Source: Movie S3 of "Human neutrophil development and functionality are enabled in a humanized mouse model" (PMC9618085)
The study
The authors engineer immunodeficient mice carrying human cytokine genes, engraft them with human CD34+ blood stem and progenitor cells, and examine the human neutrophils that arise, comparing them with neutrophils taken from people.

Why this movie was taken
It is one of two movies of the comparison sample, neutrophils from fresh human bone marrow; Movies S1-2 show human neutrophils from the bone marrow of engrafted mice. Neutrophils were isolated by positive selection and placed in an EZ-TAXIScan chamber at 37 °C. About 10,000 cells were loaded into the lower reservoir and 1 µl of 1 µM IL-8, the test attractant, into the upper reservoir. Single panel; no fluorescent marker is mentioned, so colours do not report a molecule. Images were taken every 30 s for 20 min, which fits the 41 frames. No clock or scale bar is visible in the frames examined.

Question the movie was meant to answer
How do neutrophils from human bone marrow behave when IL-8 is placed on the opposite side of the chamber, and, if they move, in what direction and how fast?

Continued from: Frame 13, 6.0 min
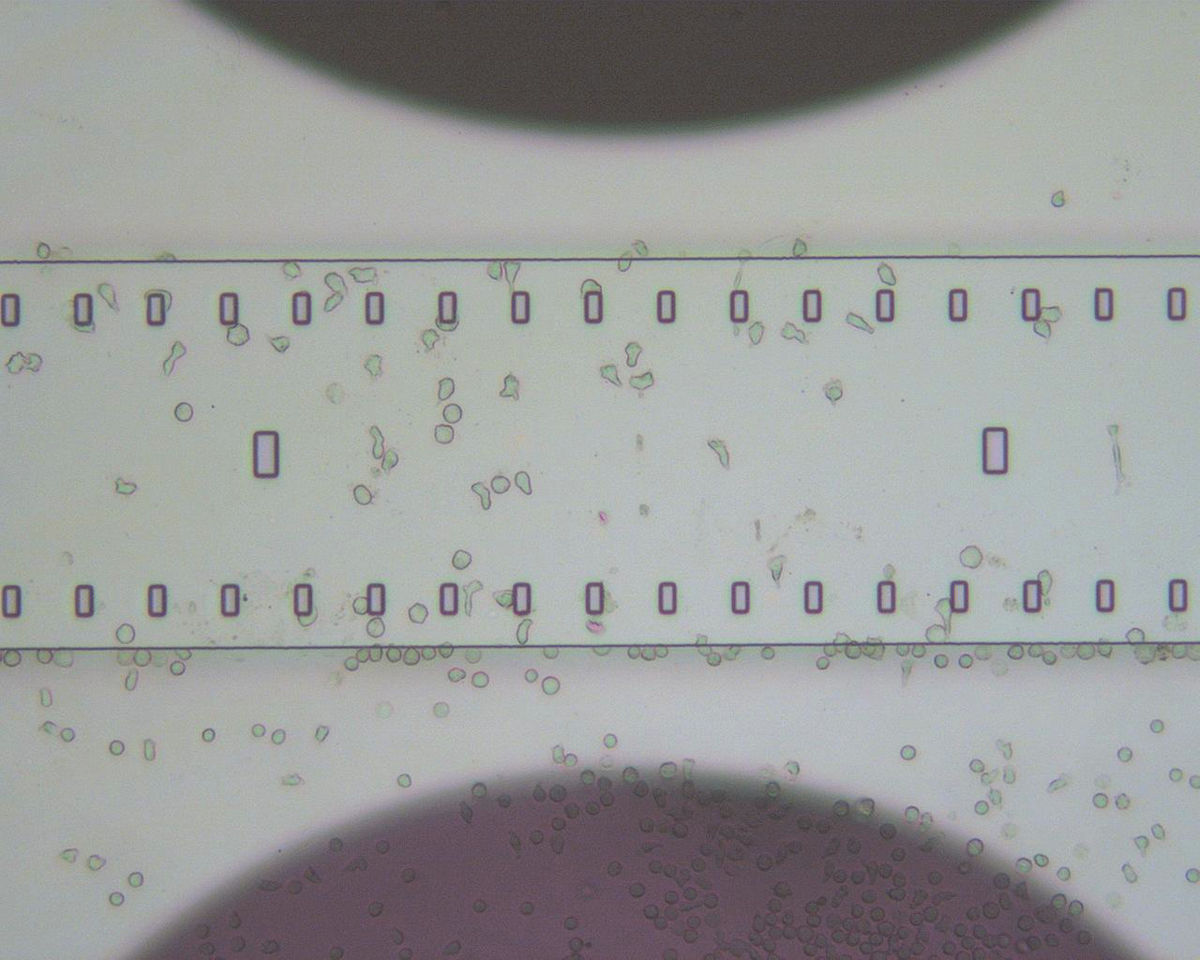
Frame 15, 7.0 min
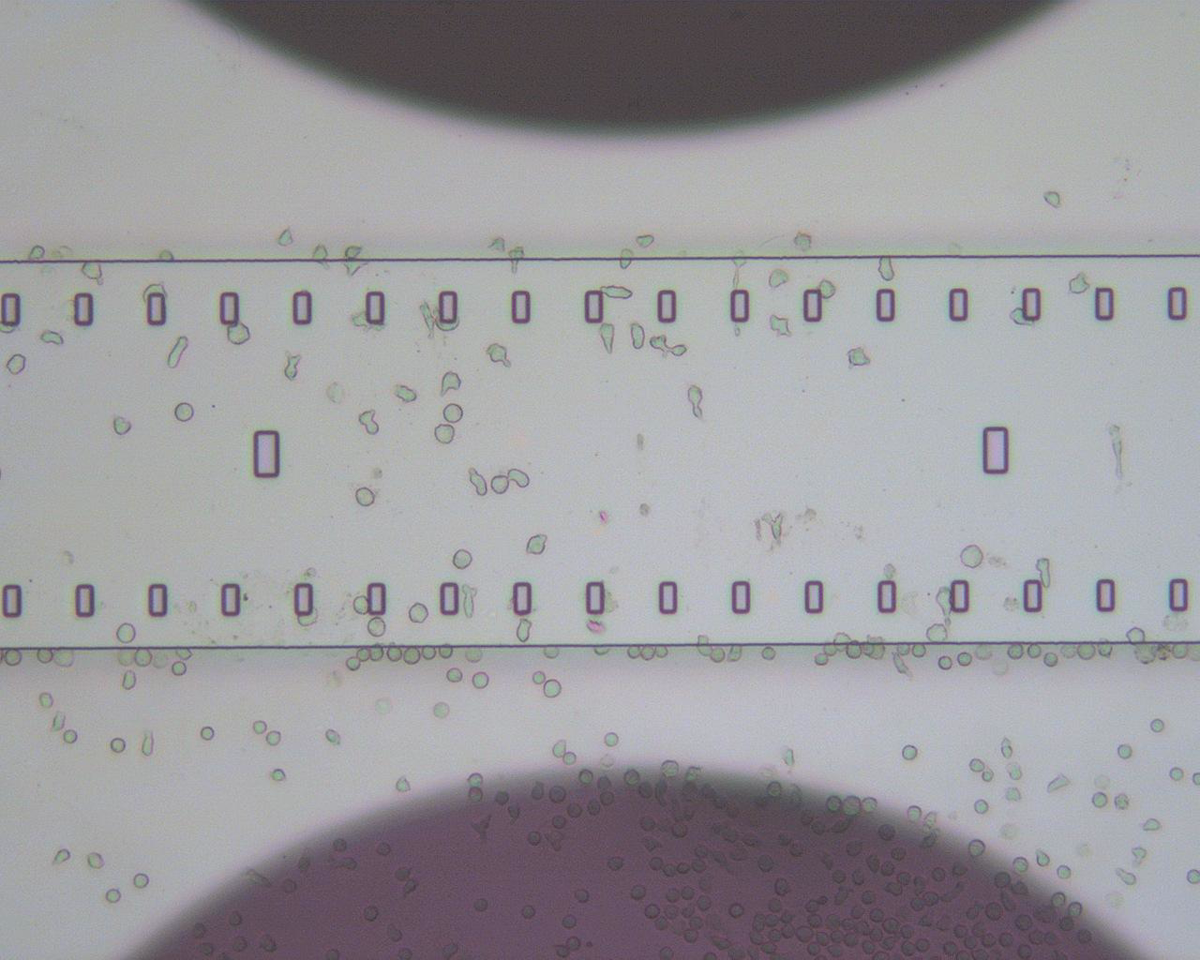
Neutrophils leave the terrace as a group, so the far pillar row delays the IL-8 response without ending it. About five cells waiting between that row and the far edge reach or cross the edge in the first 30 s, then slow, one with a tail still draped over it. Slowing right after exit fits lost confinement or a flatter gradient, and it weakens general exhaustion as the cause.

Mid-terrace guidance still works: the quickest cells cover close to 40 µm in one minute on the 260 µm terrace, and one overtakes a slower neighbour. Near the entrance, a cell pressed against a pillar slides around it and moves on at much the same pace in both halves of the interval, about 40 µm/min, so contact costs it little time.

Guidance is uneven near the far row, where one cell slips back about a diameter and another leaves its pillar sideways. Two polarized cells flanking a round one bend and reshape but gain little ground, perhaps through adhesion. Round cells stay still, and no new entry is clear.

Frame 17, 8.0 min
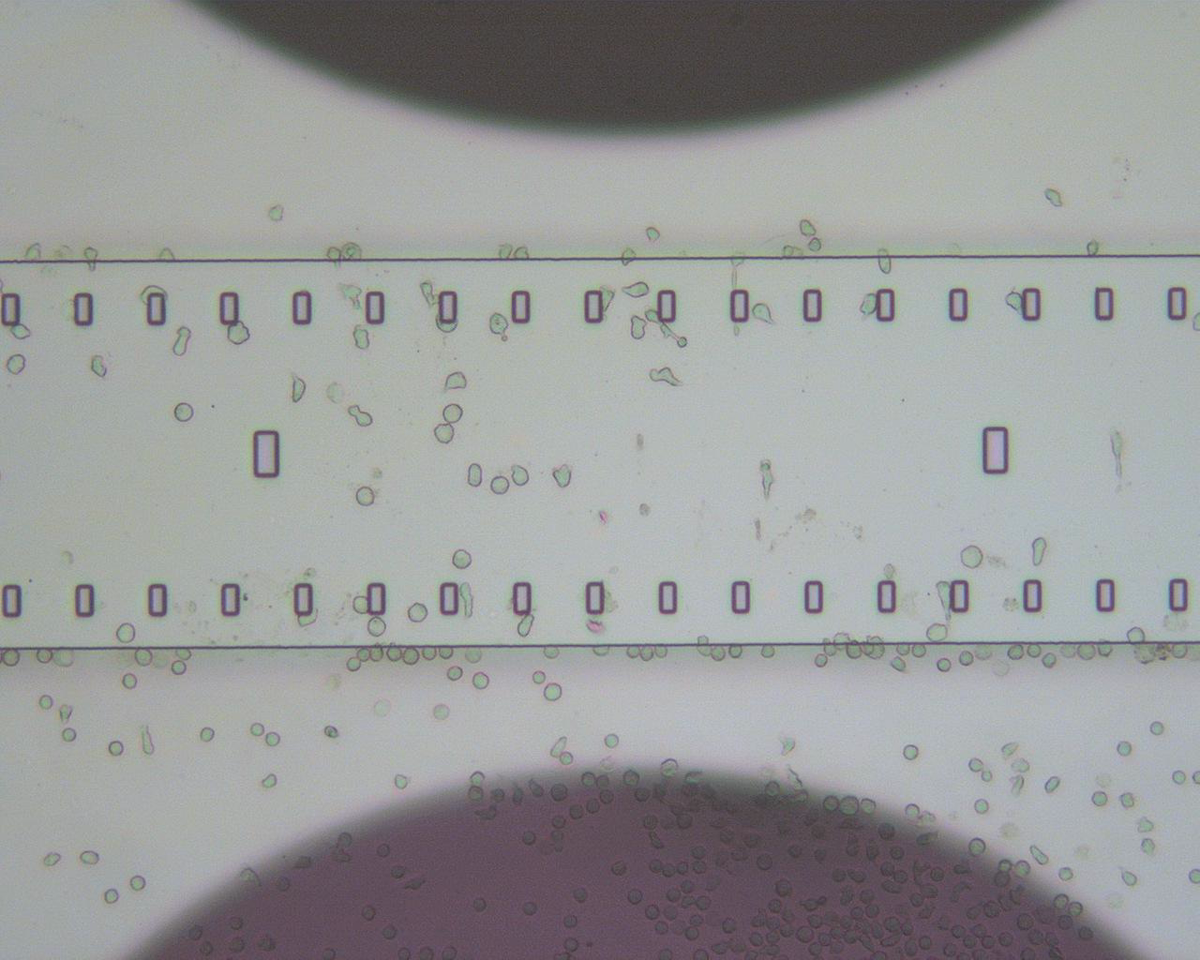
The first wave of IL-8-responsive neutrophils is clearing the terrace while few cells replace them. Three cells near the far row reach or cross the far edge, mostly in the first 30 s, then slow. This repeats the earlier exit pattern and fits lost confinement or a flatter gradient.

The signal still guides followers. One near-half cell, first moving diagonally then straight ahead, travels about 50 µm in a minute on the 260 µm terrace, the fastest run so far. Another leaves an adherent patch of debris and elongates toward the far side, trailing a thin tail, probably as rear adhesions release.

Steering is looser near the far row: one polarized cell turns largely sideways, and another backs up just over a diameter, while a third runs straight into a pillar. The two cells flanking a round one become compact without advancing, so their polarity is probably collapsing. Round cells remain still and no new entry is clear, suggesting that the readily responsive fraction is limited or that entry is a bottleneck.

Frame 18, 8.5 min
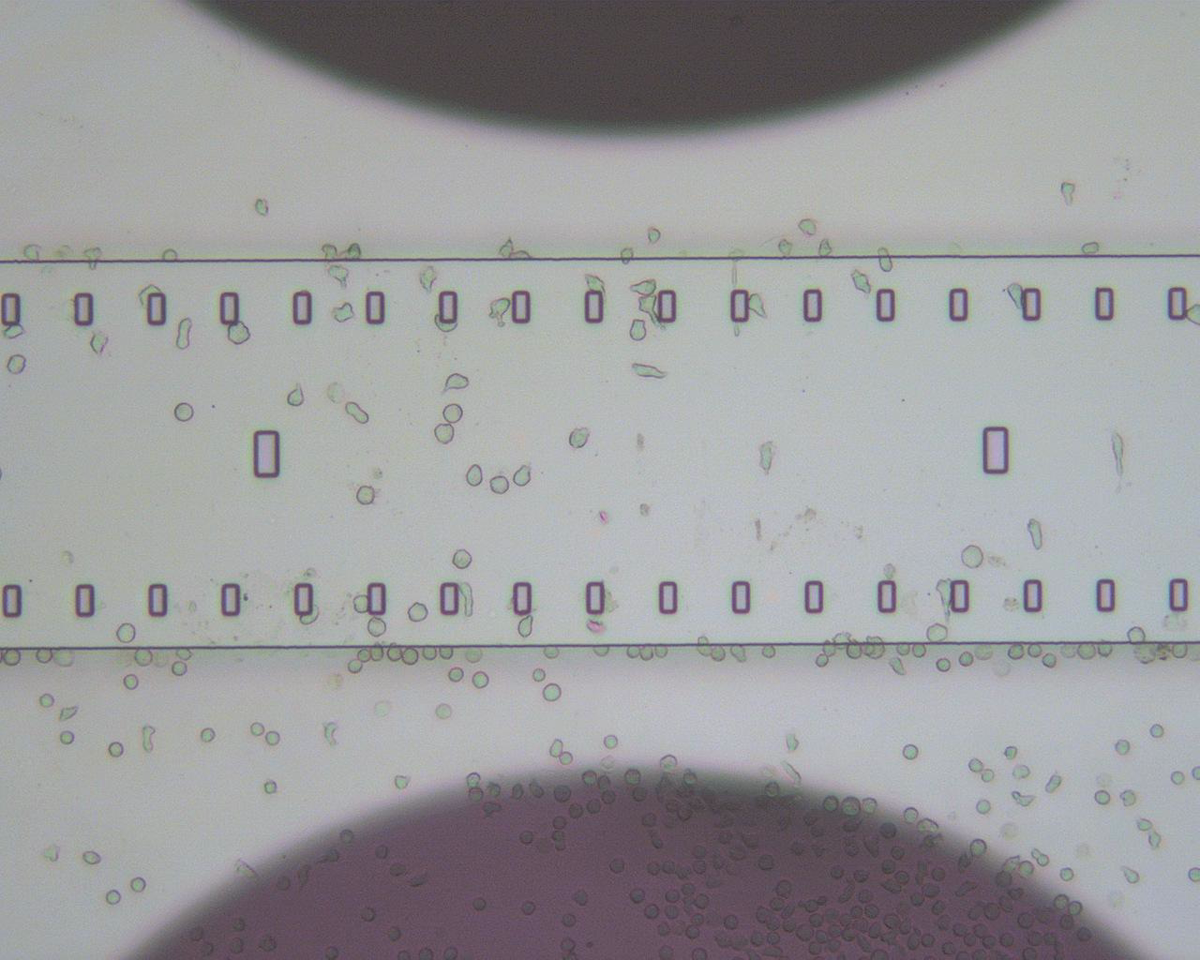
IL-8 still steers the remaining followers, while neutrophils at the far pillar row are working around obstacles more than advancing. The quickest mid-terrace cell covers about 27 µm in 30 s (near 55 µm/min on the 260 µm terrace), with a slight sideways drift. The cell that left the debris patch advances about one diameter and its thin tail shortens, supporting slow release of rear adhesions followed by retraction, probably through myosin II.

At the far row, one cell slides around its pillar to the IL-8 side and another peels off diagonally toward the edge, so contact redirects protrusion without ending the response. A third draws in its long tail but stays flattened against a pillar. Just behind, one polarized cell crawls largely sideways.

Beyond the edge, two neutrophils drift sideways in opposite directions, which argues against uniform flow and fits weak guidance. One cell flanking the round one keeps a blunt point, so its polarity has not fully collapsed. No new entry is clear.

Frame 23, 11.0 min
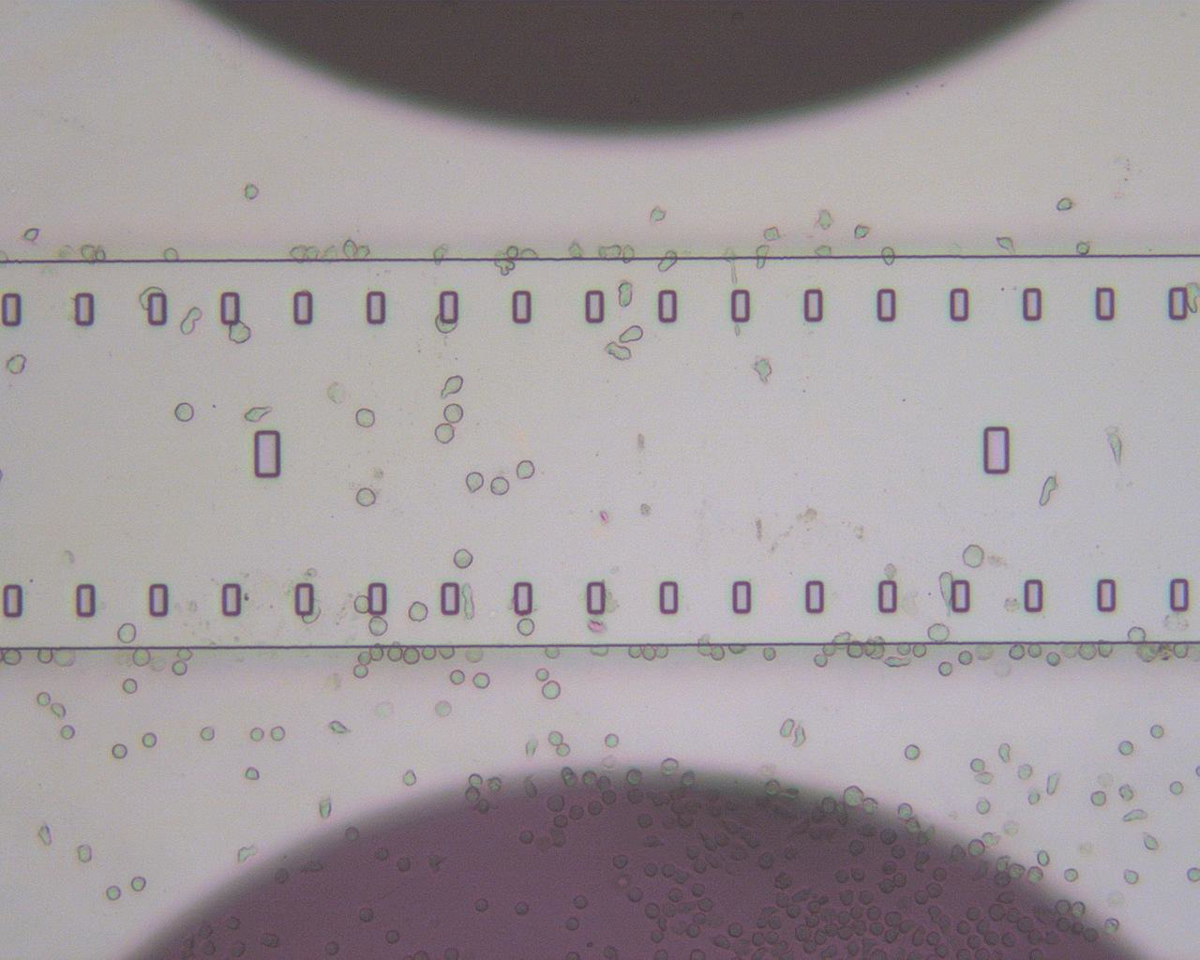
The IL-8 response is finishing its first wave: responsive neutrophils empty from the far pillar row with no clear replacement through the near edge. Most cells waiting there, including the one flattened against its pillar, reach or cross the far edge, then gather beside it or creep on slowly. This repeated slowing again fits lost confinement or a flatter gradient.

Guidance still works for late cells, but unevenly. One follower gains about 100 µm in 2.5 min (near 40 µm/min on the 260 µm terrace), passing two loitering neighbours to reach the far row. The mid-terrace cell to its side slows from over one diameter per 30 s to about half, and a cell nearer the entrance averages only about 10 µm/min. Neither is touching a pillar, so slowing may also be intrinsic.

Of the polarized pair flanking a round cell, one rounds up and stays so, while the other re-elongates for about two minutes, gains almost nothing and rounds as well, supporting polarity collapse. The cell that had backed away from the far row keeps its front and tail but crawls mostly sideways past the top of the large pillar at about 10 µm/min, so it retains motility without a reliable heading. Some reservoir cells change shape without a shared heading.

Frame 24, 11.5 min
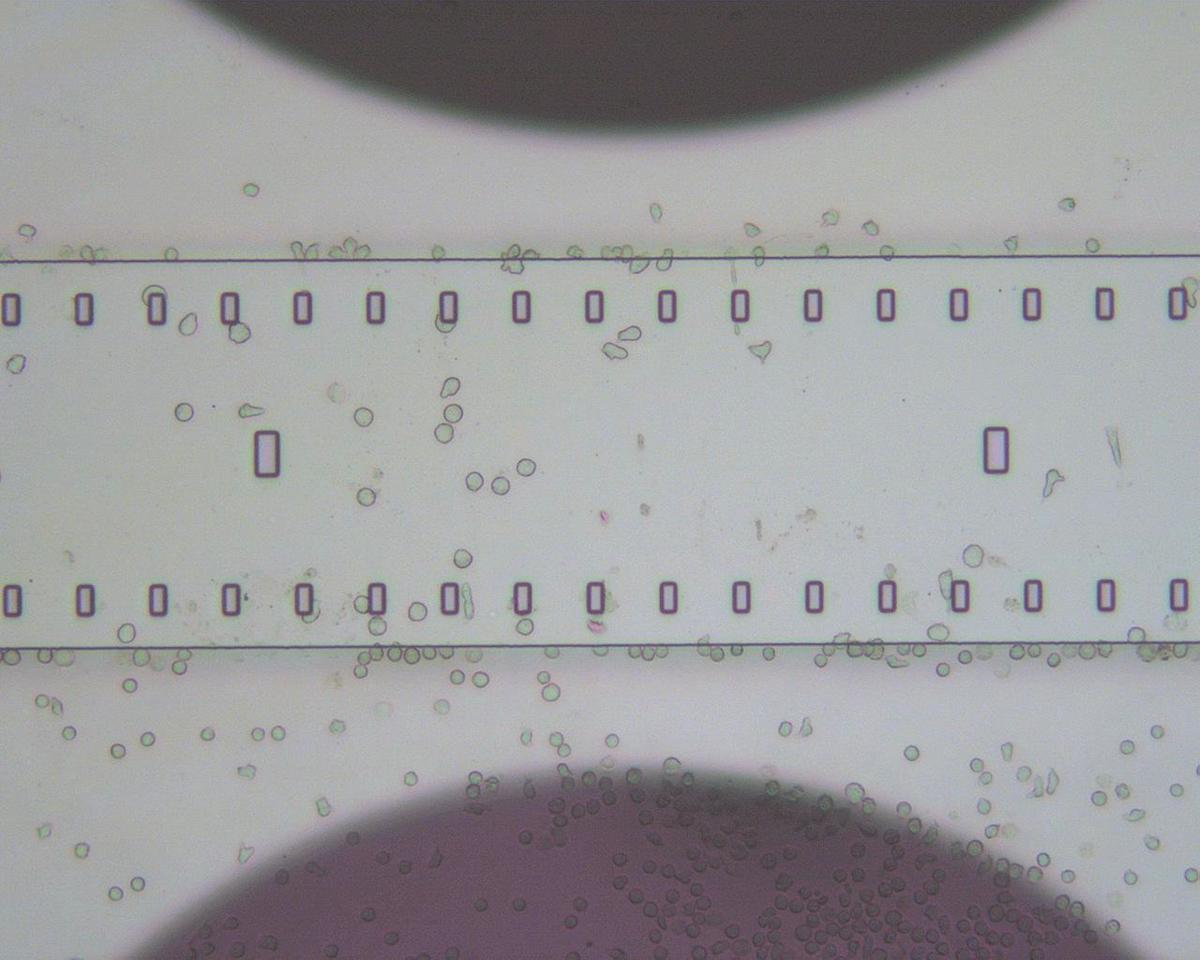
IL-8 still draws forward the responsive neutrophils left on the terrace, each at its own pace. The follower that had passed two loitering neighbours leaves the far row and reaches the far edge, covering about two cell diameters in 30 s (near 40 µm/min); the loitering pair barely shifts. The slowed mid-terrace cell now advances a little over one diameter, with a broad fan-shaped front and short tail, so its slowing was a pause, not lasting exhaustion. Actin assembly has probably settled again into one front.

The slower cell beyond the second large pillar gains only about half a diameter as its front bends sideways, perhaps because two protrusions compete. Near the other large pillar, the cell that lost direction keeps creeping sideways.

Past the far edge, neutrophils drift sideways both ways, again fitting weak guidance. An elongated cell near the far row and one in the reservoir round up, so polarity remains reversible. No new entry is clear.

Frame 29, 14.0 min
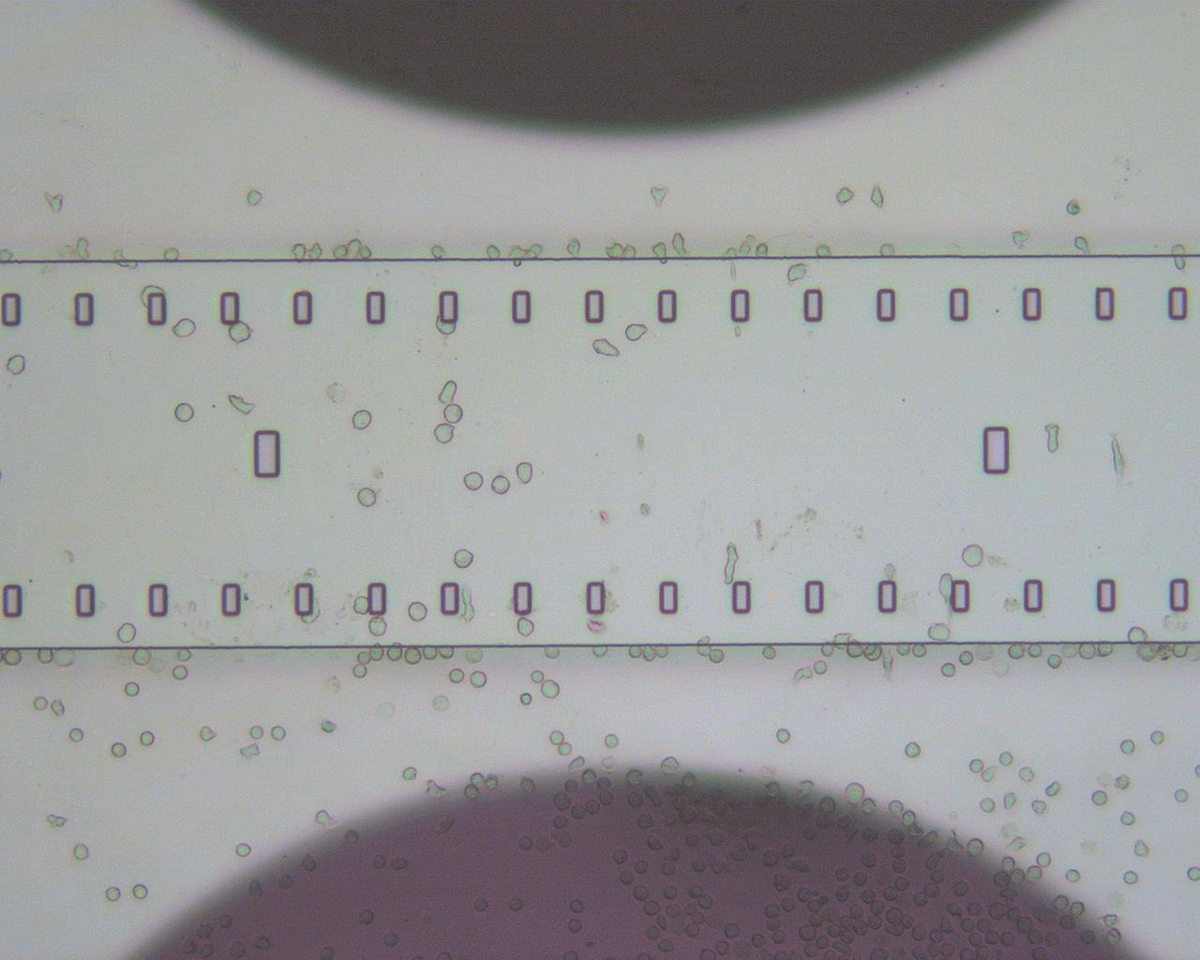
IL-8 recruitment continues: a new neutrophil crosses the near edge early in this interval, slides past a near-row pillar and elongates toward the far side. It covers about 50 µm in two minutes, roughly 25 µm/min on the 260 µm terrace. Some cells therefore respond late, perhaps because they polarize slowly or the narrow entrance holds them back.

The fan-shaped cell advances, meets a far-row pillar, bends around it and nears the far edge, so contact redirects its protrusion while its heading survives. Another leaves its pillar and squeezes onto the far edge. The slow cell beside the second large pillar straightens and gains only about two to three diameters, suggesting one front now dominates, still at about 10 µm/min.

Beyond the far edge, a few cells creep one or two diameters further, so guidance there is weak rather than absent. The loitering pair and round cells scarcely move.

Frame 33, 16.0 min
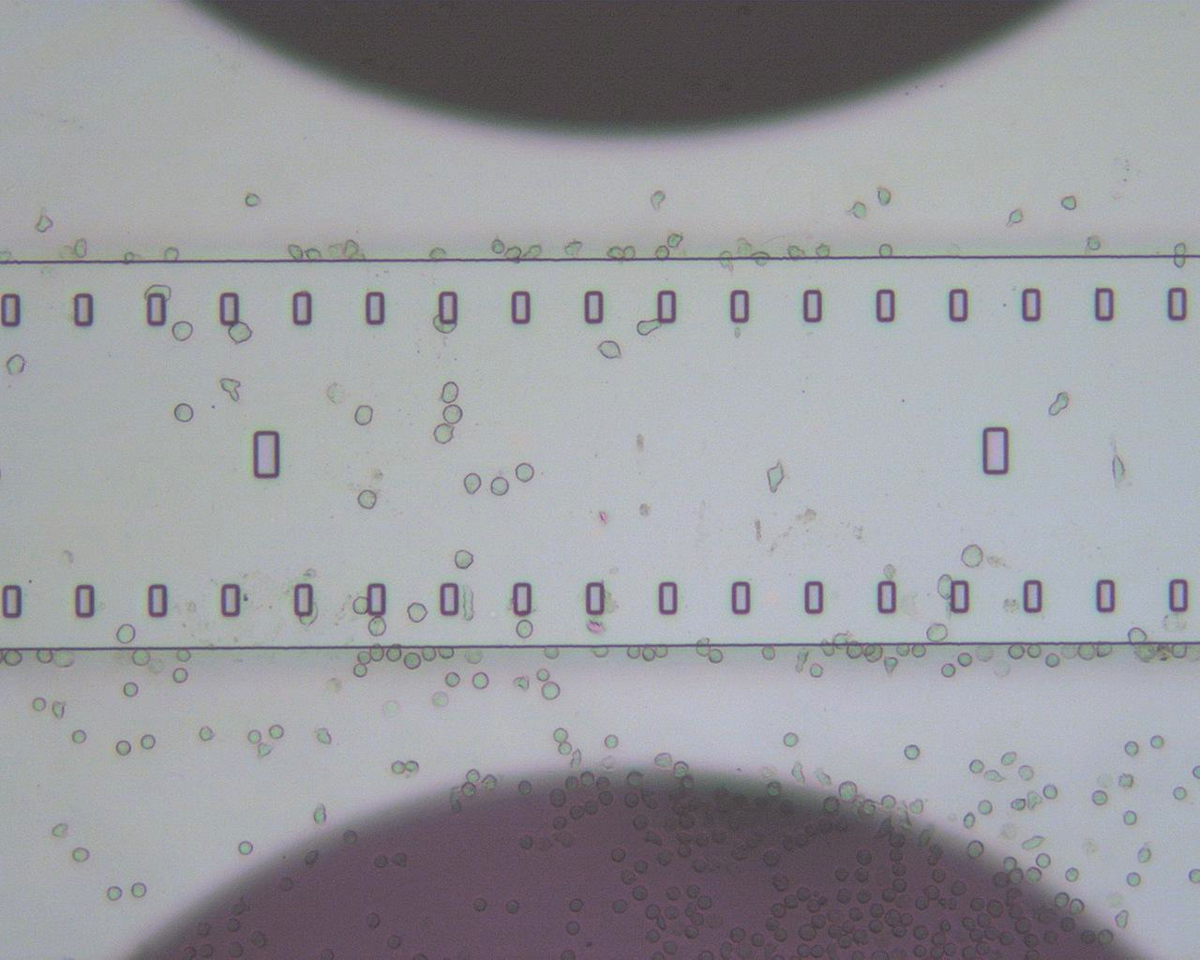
IL-8 still guides the late entrant: it crosses the near half steadily at roughly 33 µm/min on the 260 µm terrace. It veers and elongates obliquely, then realigns toward the far side, suggesting that its front is repeatedly re-aimed without losing polarity. Its sustained advance, now a little faster, suggests that its late arrival reflected delayed entry or activation, not poor crawling ability.

The slow cell beside the second large pillar gains about a diameter in the first 30 s, then bends sideways and nearly stalls. Competing protrusions therefore remain plausible, and my view that one front had come to dominate was premature. The fan-shaped cell clears the far edge. One of the loitering pair stretches forward to a far-row pillar, so it was paused, not unresponsive.

Past the far edge, one cell retreats about a diameter as another advances by a similar amount, again fitting weak guidance. Round cells stay still, some reservoir cells reshape in place, and no new entry is clear.

